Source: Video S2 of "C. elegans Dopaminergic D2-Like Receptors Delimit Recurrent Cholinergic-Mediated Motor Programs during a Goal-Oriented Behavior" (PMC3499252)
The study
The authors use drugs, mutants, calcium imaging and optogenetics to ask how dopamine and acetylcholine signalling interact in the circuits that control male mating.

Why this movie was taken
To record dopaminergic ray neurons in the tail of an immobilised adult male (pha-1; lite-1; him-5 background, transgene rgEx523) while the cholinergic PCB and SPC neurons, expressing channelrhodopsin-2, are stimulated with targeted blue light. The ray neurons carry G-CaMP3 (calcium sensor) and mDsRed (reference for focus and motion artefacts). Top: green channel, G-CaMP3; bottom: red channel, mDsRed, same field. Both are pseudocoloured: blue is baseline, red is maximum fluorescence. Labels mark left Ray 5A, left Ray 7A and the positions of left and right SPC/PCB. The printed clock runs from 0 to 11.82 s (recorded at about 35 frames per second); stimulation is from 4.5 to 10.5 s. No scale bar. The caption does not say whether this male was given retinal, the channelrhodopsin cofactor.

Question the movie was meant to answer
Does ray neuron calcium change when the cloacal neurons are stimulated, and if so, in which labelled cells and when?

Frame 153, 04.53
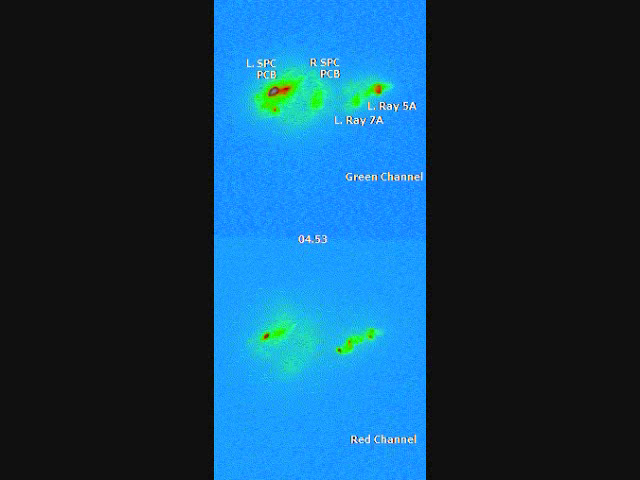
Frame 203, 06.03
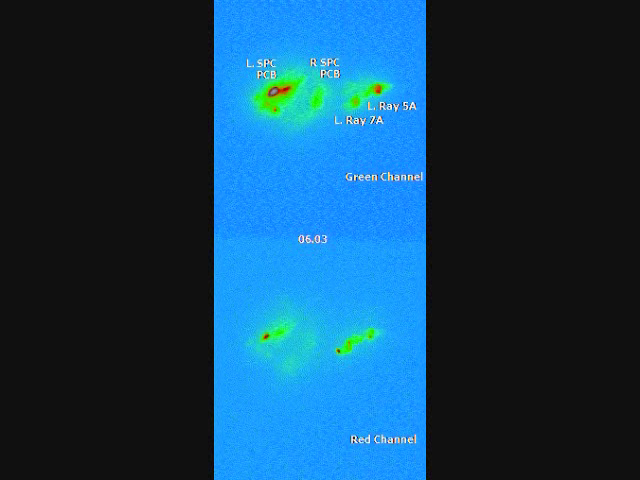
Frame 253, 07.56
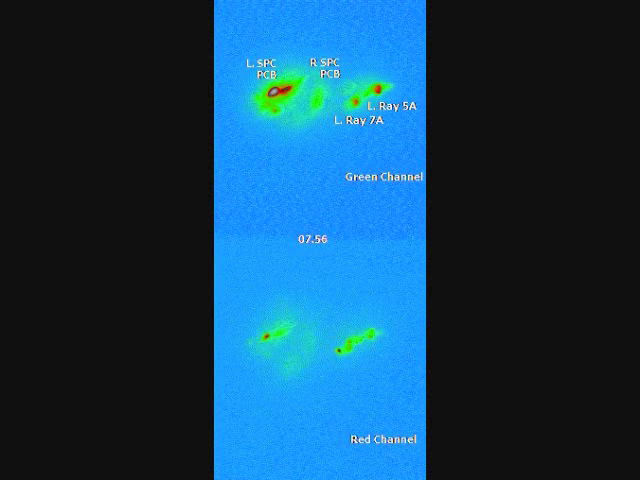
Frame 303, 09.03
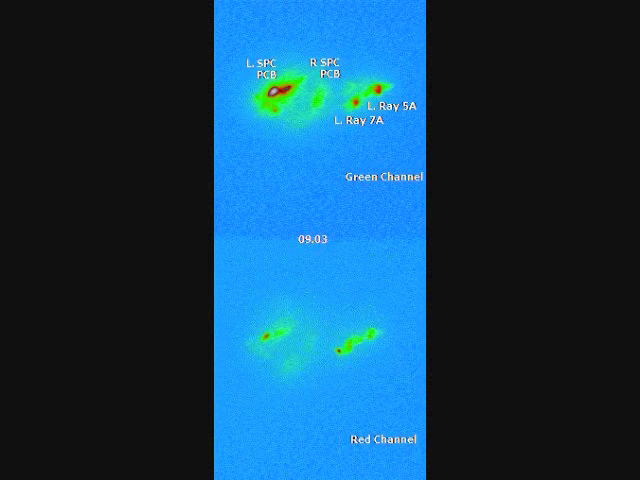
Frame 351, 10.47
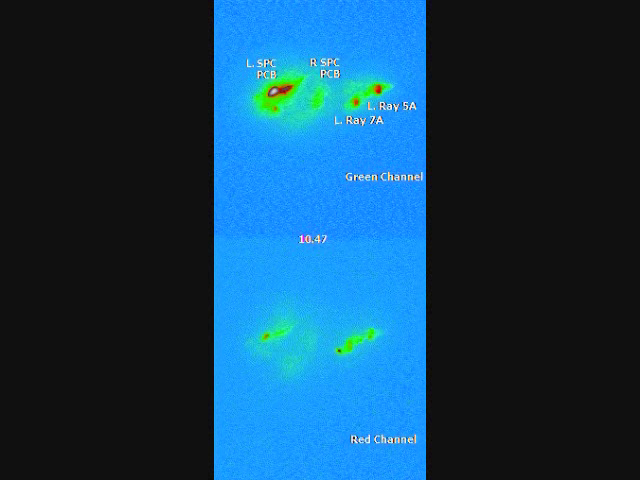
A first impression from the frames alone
Left Ray 7A responds to SPC/PCB illumination with a slow calcium ramp and a plateau that does not adapt. Seen: after a tiny stray-light step, Ray 7A G-CaMP3 leaves its flicker within about 0.4 s. It is clearly raised by 6.03 s, strong by 7.56 s, and levels at about 9 to 10.5 s with no peak and decline. mDsRed neither rises nor shifts. Established: channelrhodopsin-2 current peaks within milliseconds and then sags to a plateau, and the sensor settles in under a second. The ramp is therefore slower than either the actuator or the reporter. Inference: Ray 7A may integrate weak sustained cholinergic drive, through diffusing acetylcholine, recurrent interneurons or calcium build-up. It would then report how long cloacal activity has lasted rather than its onset. A dopamine brake with that property would engage only during prolonged prodding. The display scale is not linear, so the shape of the ramp is approximate.

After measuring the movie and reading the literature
Slow calcium ramp in Ray 7A, already plotted
In the one filmed male, calcium in a tail dopamine neuron climbed for over four seconds while nearby cloacal neurons were lit and sagged only slightly before lights-off; the ramp is real, but the paper already plots it for 14 males, of which about 9 show a slow rise and fewer show the plateau.

The tests that would decide the mechanism, namely pulses of different length, graded light, transmission mutants and cloacal calcium, cannot be run on these files. What follows is therefore a description with an open cause.

Ray 7A is a dopaminergic sensory neuron of the male tail. In the one filmed male, its calcium signal builds over seconds while the cholinergic cloacal neurons are illuminated. I inverted the pseudocolour to a monotone index. After a small step at light-on, shared with the background and so stray light, the signal leaves the noise at 4.89 s, rises through every window to about 9.2 s and sags slightly. Warping the index moves the half-rise only between 1.7 and 2.0 s, while the lit cloacal spots switch on in one frame. The red channel declines and the field does not move. The observation stands, except that the plateau is brief and not perfectly flat.

The kinetic form is not settled. A single exponential, a delayed exponential and a straight ramp to a ceiling fit about equally; a two-stage filter fits best; only a never-ending line fails. Something between light and somatic calcium is slow, since channelrhodopsin and the sensor are faster (established knowledge). Recurrent cloacal activity, an indirect relay, slow calcium removal or indicator buffering would all serve. The mean response needs retinal: about 65-70% in 14 males against 3% or less in 11.

The paper limits any general claim. By eye, about 9 of 14 males in Figure S6 rise over seconds, but only about 3, at most 5, also level off as here. Two rise fast, one is delayed and steep, one jumps late, one is too noisy. About 9 are already rising before the pulse, which the legend assigns in some males to stray light. In 3-4 males the signal drops at light-on, and the mean does not level before light-off. In the mating example, ray calcium rises in a second and then falls, and later work reports no gross change after insertion.

The ramp is thus already in print. The paper also says that Ray 7A is not postsynaptic to these cells and proposes a humoral or interneuron route. In the passages read it gives no kinetics and no duration reading. Slow ramps occur in neighbouring male neurons, and leaky integration is known in AWB. What remains is an untested idea, which I rate at 8%. A side note: the bright soma called Ray 5A in the movie is labelled ray 9A in Figure 4B, which shows a closely similar field.

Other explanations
Rivals 1-3 divide the slow stage if the best explanation holds, and may act together; none was tested.
1. Slow upstream network (recurrent, self-amplifying cloacal activity that Ray 7A follows): about 45%. For: reciprocal synapses described in the paper; late or delayed jumps in 2 of 14 males. Against: cloacal calcium was not recorded; the green there includes ChR2::YFP.
2. Slow calcium handling or indicator buffering in Ray 7A: about 25%. For: off decay of 1.2-2.7 s, comparable to the on time; precedent in AWB. Against: 2 of 14 males rise fast.
3. Slow transmitter build-up or receptor signalling: about 20%. For: no direct synapse. Against: untested.
4. Light or motion artefact for the ramp: under 10%. Glare explains the initial step and part of the neighbouring rise. Against: background glare is a step, registration is stable, mean ramp absent without retinal, 11 males.
5. Pseudocolour turning a step into a ramp: under 3%.
6. Ray 7A as a dedicated duration integrator gating a dopamine brake (first reader): about 8%. For: a straight ramp to a ceiling fits as well as one exponential. Against: at most 5 of 14 males share the shape; the mean does not level before light-off; no duration test.

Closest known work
Nearest: PMC3499252 (source, opened): same cells and light protocol, and the same slow rise plotted as a mean and as 14 individuals. What is left as new is only a kinetic description of one male and the untested integrator idea.
PMC4103683 (opened by keyword): same circuit in mating males; PCA and SPV/SPD calcium rises gradually over about 4-6 s after insertion, while dopaminergic rays 5, 7, 9A show no gross change after insertion. Slow ramps are not peculiar to Ray 7A; no ray recording with cloacal optogenetics in the passages read.
PMC5441874 (opened by keyword): AWB calcium fitted as leaky integration, mainly via L-type channels. Same kind of slow accumulation; different neuron, sensory stimulus, slower ramps.
PMC5940728 (abstract only): touch-evoked calcium in male ray neurons; not circuit-driven.
PMC3618225 (abstract opening only): male mating, rays and command interneurons; not this recording.

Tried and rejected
Pseudocolour-made ramp: rejected by power transforms and one-frame steps at PCB/SPC.
Drift or focus: rejected by registration and the red channel.
Glare as the whole effect: rejected.
Splice: only isolated encoding duplicates.
My earlier claim that a single exponential is the favoured shape: withdrawn; a two-stage filter fits better and a ramp to a ceiling equally well.
Soma-edge pixels as linear calibration: similar tau (1.8 s), contaminated by glare.
Video S1 as control or repeat: unsuitable.
Matching this male to a Figure S6 panel: by eye, no secure match.

